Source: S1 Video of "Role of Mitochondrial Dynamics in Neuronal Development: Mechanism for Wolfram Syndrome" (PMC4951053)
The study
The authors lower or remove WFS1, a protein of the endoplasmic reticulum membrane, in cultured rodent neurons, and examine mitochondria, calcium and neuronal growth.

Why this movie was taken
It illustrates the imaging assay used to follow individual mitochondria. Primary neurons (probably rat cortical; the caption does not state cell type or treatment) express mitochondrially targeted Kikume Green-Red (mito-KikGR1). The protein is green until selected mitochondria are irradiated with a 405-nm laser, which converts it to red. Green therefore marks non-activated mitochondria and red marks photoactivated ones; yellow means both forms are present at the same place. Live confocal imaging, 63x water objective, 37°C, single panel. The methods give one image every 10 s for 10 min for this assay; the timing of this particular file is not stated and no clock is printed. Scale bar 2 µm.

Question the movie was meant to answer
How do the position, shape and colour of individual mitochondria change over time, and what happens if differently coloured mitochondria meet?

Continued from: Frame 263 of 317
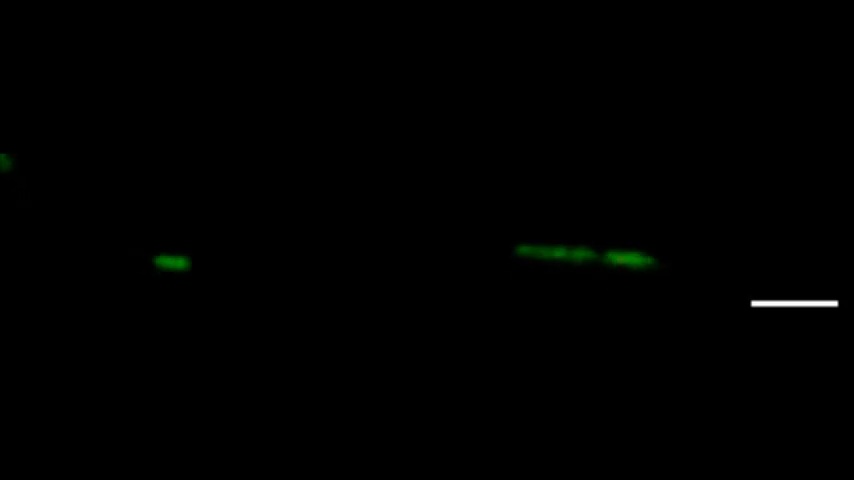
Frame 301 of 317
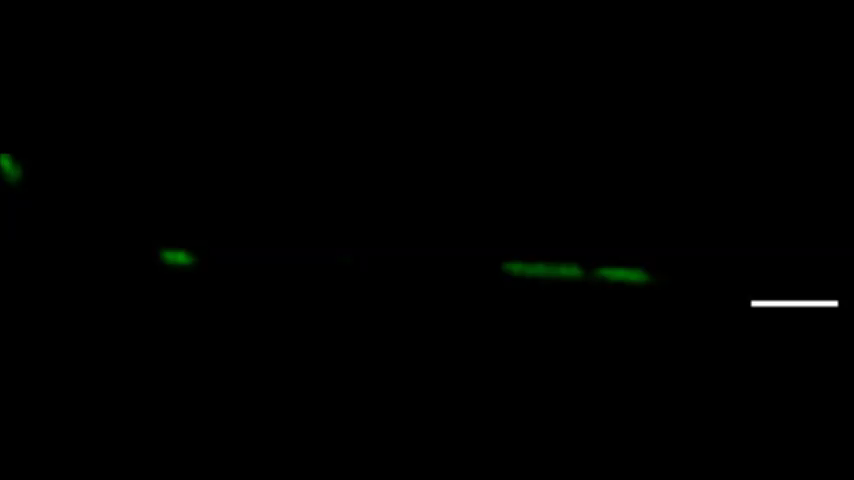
The fused mitochondrion is probably dividing near its old junction, into parts of about 1.8 and 1.2 µm, close to the original partners' sizes. The break first widens to about 0.3 µm, with a faint thread of non-activated protein in it, then opens in two steps to nearly 0.9 µm and goes dark for three images. The partner-derived part moves away first, then the rod-derived one shifts the other way. Such independent movement of two visible bodies favours fission over a focus dip and suggests separate motors or tethers.

The parts then close quickly to about 0.3 µm, and a faint non-activated trace returns between them. This repeats the earlier opening that closed within one image, so recoil of a membrane thread is a serious alternative to opposing motors, and complete scission is unproven. They have not visibly refused.

Drp1 is the probable cutter if they have divided. In cultured neurons fission typically follows fusion [PMC4798454], so this would complete an ordinary cycle, with matrix mixing long finished. Photoactivated protein is now undetectable, so its inheritance cannot be followed. The edge mitochondrion retreats, then re-enters without contact.

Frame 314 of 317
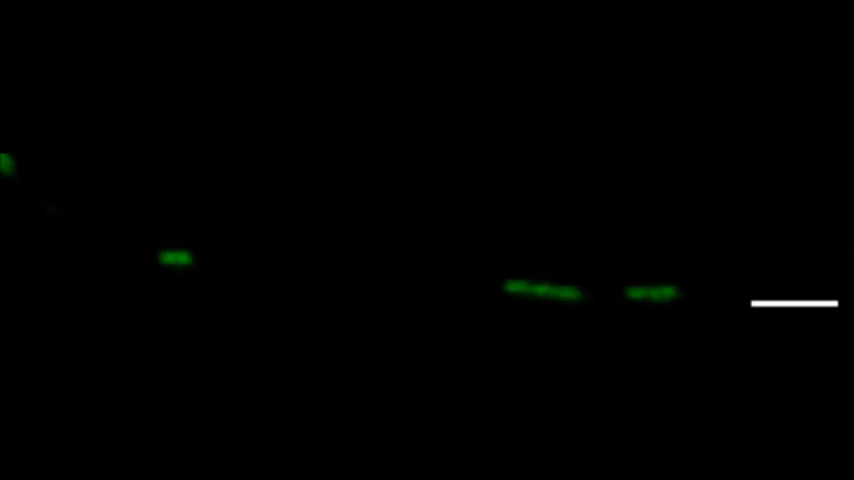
The two parts separate again, to about 1.0 µm, which keeps fission the likeliest reading without proving it. The partner-derived part does the travelling: it moves about 0.65 µm away from the rod-derived one, most of it in the first two steps, then slows. The rod-derived part barely moves along the neurite, so the gap grows from about 0.3 to 1.0 µm and stays open. One motor-driven daughter beside an anchored sister fits this. A faint trace of non-activated protein lies in the gap early and is then lost, perhaps a last membrane thread thinning or snapping, though blur is possible.

The gap is only about as wide as the two earlier full openings, both of which closed again, so the absence of recoil over these few images does not yet exclude an elastic link.

Both parts also shift sideways by 0.4-0.5 µm while the far mitochondrion does not, probably local bending of the neurite. They keep their lengths, near 1.8 and 1.2 µm, and show no refusion. Photoactivated protein remains undetectable, so what each inherited rests on the earlier mixing.

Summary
Neuronal mitochondria are carried by motors, joined by fusion and separated by fission. Photoconverting one of them gives its matrix an identity that reveals mixing. No clock is printed, so times are frame numbers; the file shows 74 distinct images, each held for 4-5 frames, or about 12 min if the methods' 10-s interval applies. At frame 1, three separate mitochondria carry only non-activated mito-KikGR1. By frame 6 the short one beside the rod is photoactivated. Over frames 10-31 it approaches the rod, retreats and returns, probably through alternating kinesin and dynein activity, then mostly pauses until about frame 83. The pair touch by frame 96, move together by frame 109, and at frame 113 share both forms in one body about 3 µm long, so the inner membranes have probably fused too. This body makes a run of about 1.3 µm by frame 164, then stays largely in place. At frame 228 it opens into two parts near 1 µm apart and is continuous again at frame 233. A constriction near the old junction reaches a near-break by frame 263, opens widely by frame 293, closes to about 0.3 µm by frame 301, and stands at about 1 µm at frame 314. Fission, probably through Drp1, is likely but not proven. The far mitochondrion never joins.

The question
The movie answers this clearly for fusion and partly for the rest. Position changes through short, reversible runs and long pauses (frames 10-96), then a longer trip after fusion (frames 138-164). Shape changes mainly when two bodies become one and later part again, while bending and tilting are minor. Differently labelled mitochondria can come close without mixing (frames 27-31) and touch without photoactivated protein entering the rod (frames 96-104). They then share both forms throughout one body from frame 113, with the ends even by frame 121. The photoactivated signal later fades faster than the non-activated one, probably by bleaching, so inheritance is not shown. Fission is probable from frames 263-314, but earlier gaps closed, so a thin link may remain. One pair of unknown treatment says nothing about WFS1.

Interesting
1. Every opening leaves a partner-derived part of about 1.1-1.2 µm, close to its original size, and a brief thinning near the junction appears right after fusion (frame 117). The junction may stay a weak point, perhaps at an ER contact, since fusion and fission machineries meet at ER contacts in other cells [PMC9725753]. Confidence is moderate for the position and low for the cause, from one pair. Test: label ER, mitofusin and Drp1, and compare many fusion and fission sites with random positions.

2. Approaches to about 0.6 µm, and one to about 0.25 µm (frame 87), fail; mixing follows only after end-to-end contact held for four images. In cultured cortical neurons only about one contact in 14 ends in fusion [PMC4798454]. A step after contact, such as tethering, may therefore limit fusion. Confidence is moderate. Test: measure contact-to-mixing delays with faster imaging and reduced mitofusin or OPA1.

3. The gap opens to about 1 µm and closes again at least twice (frames 228-233 and 293-301). A thin elastic link may hold the parts together before final scission, or they may divide and rejoin. Confidence is low. Test: image an outer-membrane marker beside the matrix label, and photoactivate one part while the gap is open to see whether matrix still passes.

